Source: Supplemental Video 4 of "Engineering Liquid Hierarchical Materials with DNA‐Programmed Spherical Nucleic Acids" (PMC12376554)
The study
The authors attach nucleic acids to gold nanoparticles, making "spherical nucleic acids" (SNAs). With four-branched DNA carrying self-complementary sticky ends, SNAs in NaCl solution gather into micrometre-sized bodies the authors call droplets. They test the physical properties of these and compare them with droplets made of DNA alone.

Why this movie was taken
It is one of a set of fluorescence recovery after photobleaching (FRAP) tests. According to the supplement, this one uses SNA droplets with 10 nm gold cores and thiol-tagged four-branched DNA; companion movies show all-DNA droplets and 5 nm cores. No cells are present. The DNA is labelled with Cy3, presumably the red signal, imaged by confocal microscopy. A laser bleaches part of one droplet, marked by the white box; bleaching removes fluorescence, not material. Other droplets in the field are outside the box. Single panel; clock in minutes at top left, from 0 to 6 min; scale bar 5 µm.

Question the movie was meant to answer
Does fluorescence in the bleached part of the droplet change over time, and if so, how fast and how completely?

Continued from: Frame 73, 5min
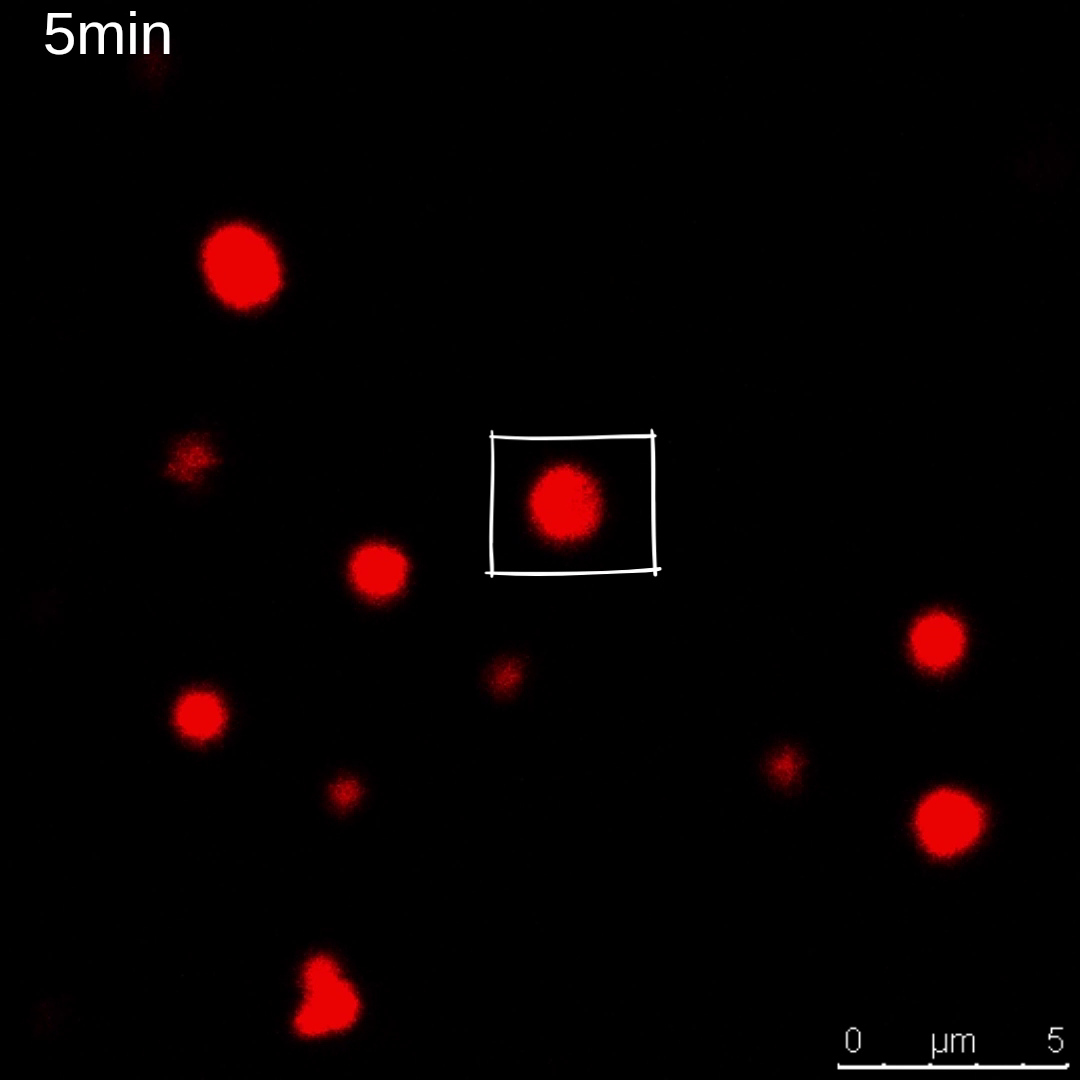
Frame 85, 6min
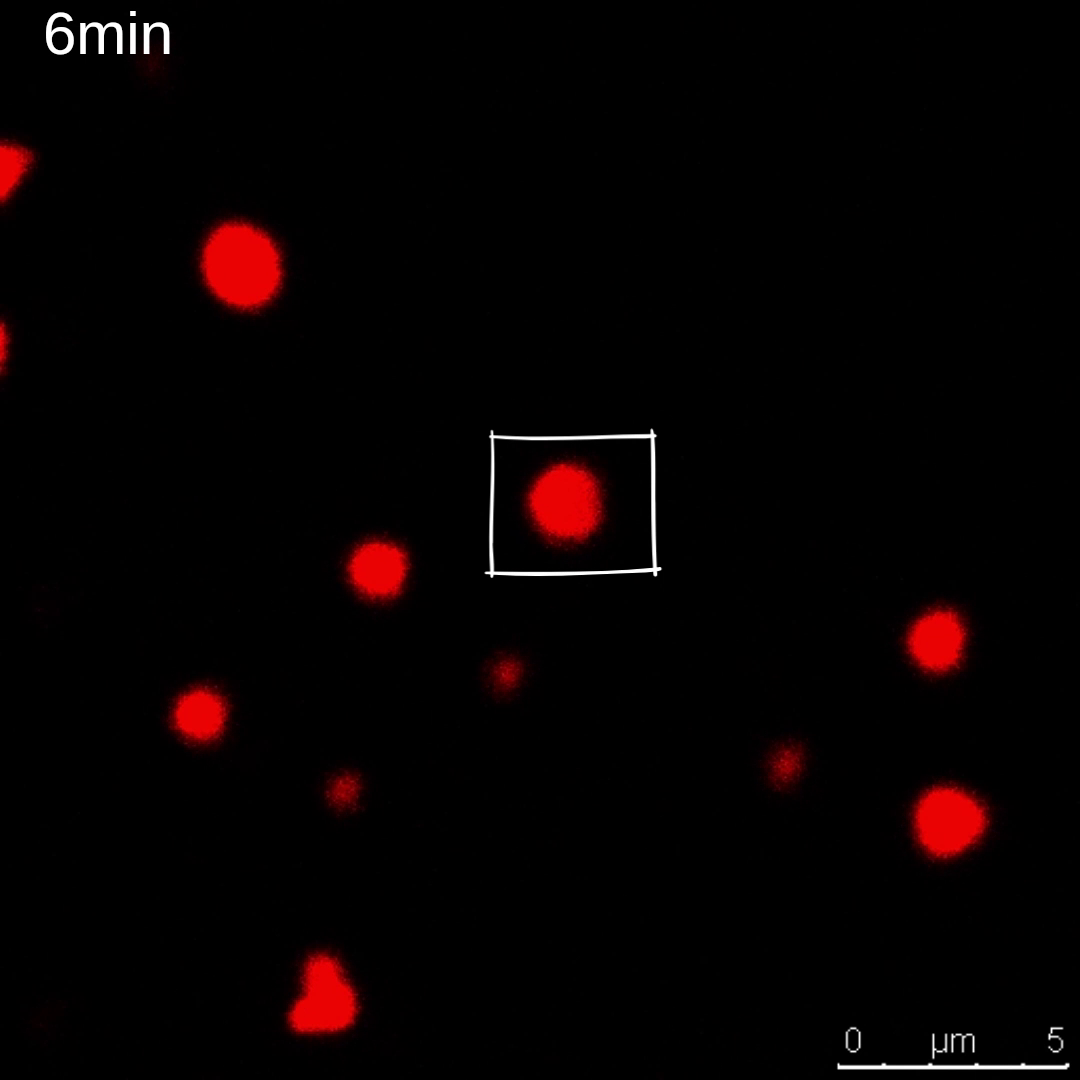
The network has nearly, but not fully, evened out its Cy3-DNA: the last distinct specks have merged into a faint band just inside the far edge. There, about 0.2–0.4 µm deep, the bleached side is still roughly 7% dimmer than the opposite side, a lopsidedness the unbleached neighbours do not show at that depth. The band recovered little over this minute, so either diffusion is in its last slow stage or a small fraction of strands is held by too many links to move. The central area is saturated, which hides any deficit there and prevents a true recovery percentage. The droplet stayed whole and compact, so links probably opened and re-paired without the body coming apart, as in a very viscous liquid or a gel with reversible bonds.

The dim ragged body below the largest droplet has vanished within a minute while its neighbours stayed put, so it was probably a loose body passing through the focal plane. Two bright bodies now sit at the adjacent field edge, one angular; either could be that body or a new arrival. The lobed body shifted by less than 0.1 µm and turned by about 10°. It still has not rounded, so fast local exchange there, if present, has not produced visible fusion.

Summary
Each droplet is a network of DNA-coated gold particles joined by self-complementary sticky ends, with sodium screening the repulsion between strands. If those links open and re-pair, Cy3-DNA can travel through the body without the body coming apart. At 0 min the bleach had darkened one side of a droplet about 1.5 µm wide. Cy3-DNA returned, faster beside the unbleached side, and by 1 min only a dim patch remained near the far edge. Gains then slowed: faint specks at 3 min, slight graininess at 4 min, and at 6 min a faint band inside the far edge, about 7% dimmer than the opposite side. This course fits diffusion down a flattening gradient, with a rough coefficient of 0.001 µm²/s, and the droplet stayed whole. The round neighbours kept their places, but their outlines widened by 8–12% in area while the dim small bodies faded, which suggests slow focus creep and may add a little to the late gain. A lobed body that appeared by 1 min was still lobed at 6 min. Link exchange is inferred; the movie shows only that label moved, not whether particles moved with it.

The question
Yes, fluorescence in the bleached part recovers. In the darkest zone, about half of the visible deficit is made up by the second image and about 80% by 2 min, followed by a slow tail. Recovery looks nearly complete in the saturated centre, but in the less saturated rim about 13–15% of the starting gap between the two sides remains at 6 min. The movie answers clearly that recovery occurs and takes minutes, but only partly how fast and how completely. The clipped display hides deficits, there is no pre-bleach frame, and the images are only about a minute apart (51–60 s if evenly spaced). A small immobile fraction remains possible. In the companion movies an all-DNA droplet refills a spot of about 2.5 µm within roughly 2 min, while a 5 nm droplet takes over 10 min for one of about 1 µm. Each shows one droplet with a different bleach size and a clipped display, so any ranking is tentative.

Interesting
1. The lobed body stays lobed for about five minutes, while Cy3-DNA crosses the boxed droplet in one or two. DNA droplets with 6-nucleotide sticky ends have a reported fusion time of about 20–24 s per µm of size at 20 °C (PMC10044877), so a liquid like that would have rounded. Label may move faster than the gold scaffold, surface tension may be very low, or glass may pin the shape. The persistence is fairly certain, its cause is not. Test: bleach one lobe, watch droplets fuse on a non-stick surface, and track the gold by scattering alongside Cy3.

2. Bleaching may change more than fluorescence. In the 5 nm companion pair, the bleached spot is also paler in bright field, and about 70% of that contrast is lost by 12 min as Cy3 returns. Gold-bearing material may have been thinned and then refilled, or bleached Cy3 may simply absorb less light. The pale spot is fairly certain, its meaning is not, and this movie has no bright-field view. Test: pre-bleach images, transmitted light at wavelengths absorbed by gold but not Cy3, and an unlabelled control.

3. The donor side never visibly dims, although internal mixing should dilute it. It is almost wholly at the display ceiling, so saturation is the likeliest reason; supply from above or below the plane, or reversible Cy3 darkening, could add to it. Confidence is low. Test: unsaturated z-stacks, whole-droplet bleaching, and a second dye.

4. Some bodies appear between frames (the lobed one by 1 min, others at the field edge at 6 min), while most neighbours barely move. Suspended droplets may be landing and sticking, which could build clusters. Arrival is moderately sure, sticking is a guess. Test: longer three-dimensional imaging on different surface coatings.

